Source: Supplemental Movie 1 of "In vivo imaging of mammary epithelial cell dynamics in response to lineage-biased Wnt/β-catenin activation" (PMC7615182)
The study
The authors combine genetic lineage tracing with repeated intravital microscopy through an imaging window implanted over the fourth mammary gland of living, anaesthetised pubertal mice, to follow luminal or basal epithelial cells with or without stabilised β-catenin.

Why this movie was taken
It is part of the control description, from an N1Cre/Tom mouse (Notch1-CreERT2; Rosa26-mTmG) with normal β-catenin. Tamoxifen switches Notch1-expressing luminal cells and their progeny from membrane tdTomato to membrane GFP. Green: recombined GFP+ luminal cells; red: non-recombined tdTomato+ mammary epithelial cells; cyan: collagen (second harmonic generation). Single panel showing one terminal end bud, imaged by multiphoton microscopy. It has 9 frames covering 6 days (144 h); t0 is 48 h after tamoxifen. Long-term stacks in the study were taken once or twice daily or 2-3 times weekly, so frame spacing may be uneven. Images were registered between sessions. No clock or scale bar is printed in the frames shown.

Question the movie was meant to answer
What do individual GFP+ luminal cells in a terminal end bud do over several days, in shape, number and position?

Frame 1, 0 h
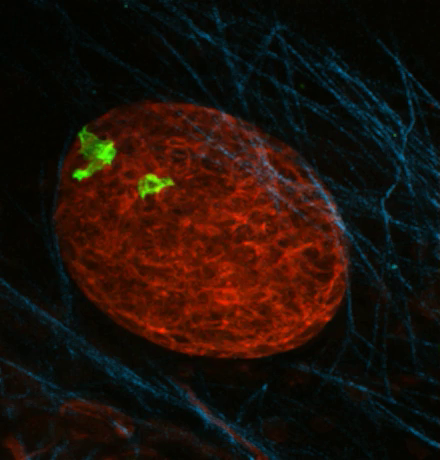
The epithelium here is a terminal end bud, the swollen growing tip of a pubertal mammary duct. In such buds, an outer layer of cap (basal) cells encloses several layers of loosely polarised luminal body cells. Hormone-driven proliferation, together with cell rearrangement, pushes the bud through the fat pad and leaves a bilayered duct behind it. Here the bud is a smooth ovoid packed with tdTomato-outlined cells. Collagen fibres run densely along and over one flank, a second bundle passes the opposite side at a short distance, and little lies against the ends, so the stroma around it is uneven.

Tamoxifen has permanently switched a few Notch1-expressing luminal cells to membrane GFP, a mark their daughters inherit. Following it tests whether luminal cells with normal β-catenin divide, move or stay put. Labelling is sparse: one isolated cell, its membrane outlining an unlabelled interior, and a larger patch near the bud margin that is probably two or more touching cells. Because 48 h have already passed since tamoxifen, that patch could be sisters or neighbours labelled independently. Both have angular outlines with pointed extensions, so these cells are not simple columns; they may be wedged between neighbours or actively protruding. One frame cannot separate these, nor show which way the bud is growing.

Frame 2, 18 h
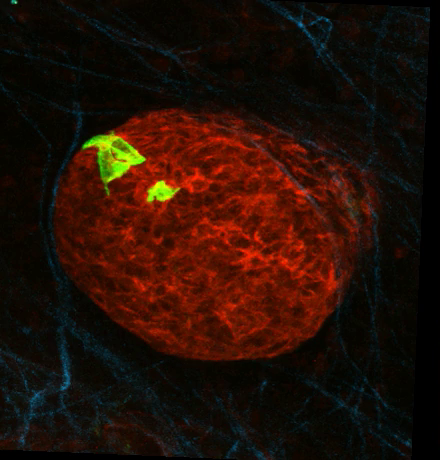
The GFP+ luminal cells are reshaping while largely keeping their neighbourhood. The marginal patch has lost its narrow, bent arm and become a broader angular sheet, now with a fine process reaching into the unlabelled epithelium. Over 18 h, changes like these probably reflect cortical actomyosin and adhesion remodelling as the cells wedge between moving neighbours, which favours active or accommodating shape change over fixed packing.

Internal membrane borders now divide the sheet into at least three apparent cells, and it covers almost four times the area of the isolated cell, strengthening the idea of a cluster. Its area has grown by about half or more since 0 h, which could come from division, from spreading, or from cells lying more squarely in the imaged plane; part of the patch was dim at 0 h, which favours the last. No division is caught.

The isolated cell remains single and close to the patch, more compact but still drawn to a point on the same side, so it shows no sign of long-range migration. The bud stays ovoid, with its collagen-rich flank appearing fuller. The collagen fibres look different, but a change in optical depth could explain that without matrix remodelling.

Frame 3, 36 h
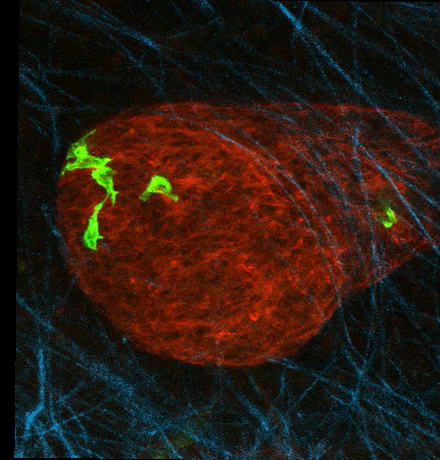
The GFP+ cluster is spreading apart within the bud. Its compact sheet has become a chain of about four cell bodies, two of them stacked at the margin, and the farthest lies beyond the fine process seen at 18 h, joined to the others by a thin strand. That cell may have migrated, trailing a tail, or tdTomato+ neighbours may have intercalated and drawn still-adherent cells apart. Either way, labelled cells are exchanging neighbours in this epithelium. The total labelled area has changed by about a tenth or less since 18 h, so the chain is most simply the same cells spread out, although a division cannot be excluded.

The isolated cell stays single and nearby, yet now arches over its neighbours on two short feet, so shape changes faster than position.

A tapering neck is now visible, showing that the cluster sits near the leading end and that the earlier "collagen-rich flank" is the trailing side. The GFP+ cell in the neck was probably out of view before, since faint signal lay on that side at 18 h; it need not have moved from the tip.

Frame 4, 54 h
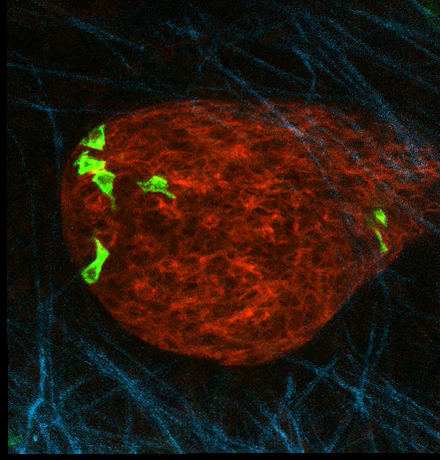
The GFP+ luminal cells at the leading end are dispersing: the chain has broken up, leaving about four bodies with tdTomato+ epithelium between some of them. The farthest has moved about a cell length along the tip margin and lost its visible strand to the others. It and its former partner still taper toward each other, as expected if adhesion gave way while neighbours intercalated; active crawling remains possible. The opposite end of the cluster has also separated, so rearrangement is not confined to one cell. Both the number of bodies and the total labelled area match 36 h, so this is separation of existing cells, with no sign of added ones.

The isolated cell has flattened but keeps its two processes and its place, so motility differs between labelled cells. In the neck, a thin second profile could be a stretched process or another cell.

The tip has not advanced against nearby collagen: fibres and bud edge keep their spacing to within about half a cell width, so mixing does not require net elongation. Clearer tdTomato+ outlines suggest a slightly deeper plane, which could hide fine connections.

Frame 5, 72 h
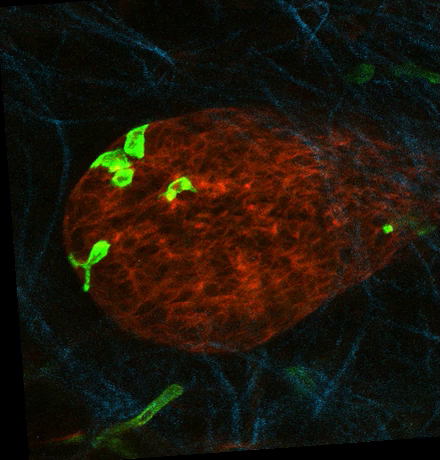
The GFP+ luminal cells have stopped spreading apart but are still remodelling. The two cells that tapered toward each other have both lost those tails, consistent with retraction after contact broke. One has become compact and rounded, which could precede mitosis, although no division is visible. The other now has a teardrop body set deeper in the epithelium and a forked process reaching the bud margin. Its cell body probably shifted inward while thin extensions stayed at the edge, which favours active protrusion, though squeezing by neighbours could do the same.

The remaining cluster cells have broadened along the margin and drawn closer together, so separation is partly reversible. The isolated cell arches again, as at 36 h. It and the cluster both lie about a cell width farther back from the tip than before, while the forked cell does not; moving together, they were probably carried by the tissue or by a tilt of the bud and did not migrate singly. The tip group still holds about four bodies, giving no evidence of net proliferation.

In the neck, the thin profile is gone; a small spot remains, with a faint arch running from it toward the duct. GFP+ tubes in the stroma are probably Notch1-lineage vessels. One was already faintly visible at 36 h, so a different focal plane probably reveals them, and it could also explain the narrower bud.

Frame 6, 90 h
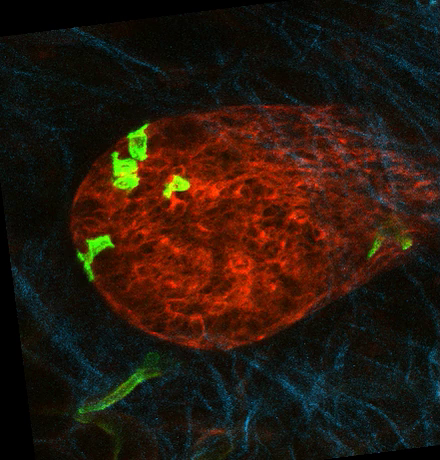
The GFP+ luminal cells are mostly changing shape in place rather than dispersing further. The broad cell in the marginal cluster has given up most of its contact with the bud edge, keeping a short process on that side, and now abuts the formerly rounded cell along a flat shared border. This suggests that protrusions are being withdrawn while adhesion to a labelled neighbour holds. The rounded cell has widened without an evident extra daughter, so the mitosis I suggested at 72 h is not supported. The tip group still holds about four bodies.

The forked cell keeps its foothold at the margin, but its thin stalk has thickened and its teardrop body has become angular, as if cytoplasm had flowed into the process. The isolated cell has lost one foot and become compact, still in place.

In the neck, the faint arch seen at 72 h now joins two bright, short profiles. They could be one cell crossing the focal plane or a vessel, so my epithelial assignment is uncertain. Rounder tdTomato+ outlines suggest another depth shift, and the tip shows no clear advance.

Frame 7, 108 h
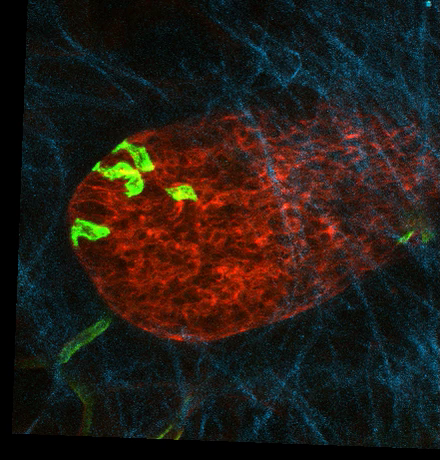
The GFP+ luminal cells at the tip are re-forming footholds on the bud edge while the group begins to draw together. In the upper group, the broad cell again sends a narrow process to the margin, where it ends in a small foot. The contact loss I described at 90 h was therefore reversible, or the plane had missed this process. Its labelled neighbour has curved inward but stays attached, so their junction survives strong bending. The third cell has stretched inward, keeping an end splayed along the edge.

The forked cell has done the reverse, shortening its marginal foot and drawing into a wedge. It also lies nearer the upper group, and the span of the four bodies has shrunk by about a fifth; neighbour movement or a tilt of the bud could do this. The isolated cell is now a compact diamond, in place. tdTomato+ cells near the edge are also elongated perpendicular to it, so this shape probably reflects local crowding or anchorage rather than a GFP+ trait.

Four bodies remain in the tip group, with no division seen. Neck signal and stromal vessel shifted inconsistently relative to the tip, so advance remains unproven.

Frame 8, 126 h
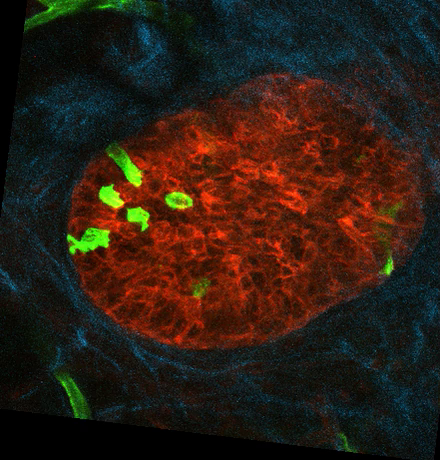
One pair of GFP+ luminal cells has come apart even as the tip group as a whole keeps drawing together. The pair joined through strong bending at 108 h is now two compact bodies with tdTomato+ epithelium between them, so that junction was not lasting. The inner cell keeps a short tail, and the outer one has no visible foot on the bud edge. Adhesion probably gave way as neighbours intercalated, although a bridge or foot could lie outside this plane.

The upper cell has straightened into a column from the margin inward. The forked cell has broadened but keeps its edge contact, and its gap to the others has narrowed by about a quarter. The isolated cell is now a smooth oval in place. The tip group still holds four bodies, with no evidence of division.

Collagen no longer crosses the bud, and epithelium fills a broad, rounded former neck. A deeper optical section probably explains this, and the faint new GFP+ patch, better than growth or migration. GFP+ signal at the trailing end now lies within the epithelial outline, favouring epithelial cells over a vessel there.

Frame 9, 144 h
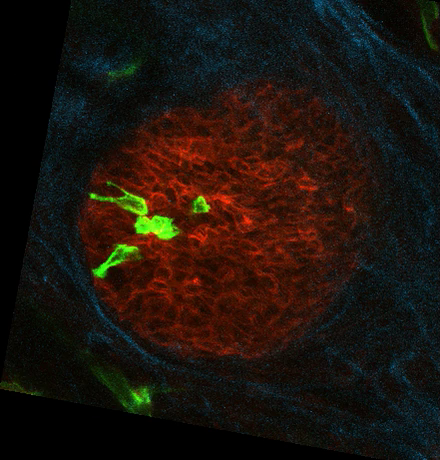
The GFP+ luminal cells at the tip have drawn together and inward while two keep slender connections toward the bud edge. The four bodies now span about half the distance they did at 90 h, so this continues the convergence seen since then. The upper cell has turned from a column into a teardrop with two processes, one ending in a small bulb at the margin. The forked cell, broad at 126 h, again has a narrow stalk and a splayed foot. Cell bodies probably move while anchored or exploring extensions lag or probe between outer cells, although crowding could also stretch them.

The two bodies apart at 126 h now abut, with the upper cell's inner end almost touching them. If identities are right, their separation was reversible or I overstated junction loss, since contact may have lain outside that plane.

The isolated cell is a small wedge, still single, its visible profile about half its former area, as expected if most of it now lies outside the plane. Four tip bodies remain, so six days show repeated shape change and local neighbour exchange without a visible division or clear clonal expansion; unseen loss or division remains possible. The rounder bud outline and missing trailing-end GFP signal probably reflect a different optical section, leaving bud growth unresolved.

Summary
A terminal end bud grows by combining proliferation with rearrangement of luminal body cells inside a cap-cell layer. In this bud, GFP+ luminal cells with normal β-catenin rearranged locally while changing shape repeatedly. At 0 and 18 h they formed a marginal cluster plus one isolated cell. By 36 h the cluster had become a chain of about four bodies joined in part by a thin strand, and by 54 h these were dispersed, some separated by tdTomato+ neighbours, as expected if contacts yielded to intercalation or crawling. Total labelled area hardly changed from 18 to 54 h, so this was redistribution more than growth. From 72 to 108 h the cells shortened and re-formed processes at the bud edge. From 90 to 144 h the group drew together, its span falling by about half, although one pair appeared separated at 126 h before abutting again at 144 h, when the bodies lay deeper and two kept slender extensions toward the edge. The isolated cell remained single and changed shape, moving little relative to the group. The tip did not visibly advance past nearby collagen from 36 to 90 h; later changes in optical section leave growth unresolved.

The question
Partly answered. Shape is clearest: individual GFP+ luminal cells switch between compact, arched, forked and stretched forms, seen at 36, 72, 108 and 144 h. Position is well supported locally: the cluster disperses between 18 and 54 h and converges between 90 and 144 h, although depth changes, bud tilt and uncertain identities limit exact tracks, and the mechanism (crawling or passive displacement) is unknown. In other end buds, cells move fast and exchange places without preferred direction within hours (PMC8217050), and the authors' 6 h movie of the same genotype shows a GFP+ group shortening an arm it had held toward the bud edge, so 18 h intervals skip many moves. Number is weakest. At 18 h the sheet already shows at least three cells; from 36 h about four tip bodies plus the isolated cell persist, without visible division or clear clonal expansion. Long intervals and optical sections could miss balanced division and loss.

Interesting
First, several GFP+ cells keep narrow feet at the bud edge while their bodies lie inward (72, 108, 144 h). They may reach between cap cells, perhaps to basement membrane. Basal identity is less likely, since this driver marked K8+, K5-negative, ERα-negative cells in pubertal ducts (PMC4331521). The shape is clear; the contact is uncertain. High-resolution stacks with laminin, K8 and K14 or p63 staining would test this.

Second, the labelled cells scarcely increased in number, although about 73% of Notch1-lineage cells were Ki67+ in puberty (PMC4331521) and end buds divide continuously under a window (PMC8217050). These cells could cycle slowly, lose daughters, or sit in a bud stalled by imaging, hormonal state or tamoxifen, which delays branching at higher doses (PMC8217050). My confidence is low to moderate. EdU, cleaved caspase-3, a Fucci reporter and comparison with unimaged, low-dose buds could separate these.

Third, GFP+ tubes lie in the stroma, clearly from 72 to 144 h, and similar signal flanks the bud in the 6 h movie. They are probably Notch1-lineage vessels (moderate to high confidence), since adult arterial endothelium uses NOTCH1 (PMC5696341), so β-catenin stabilised with this driver might also affect endothelium. CD31 staining and an epithelium-restricted CreERT2 would test that.

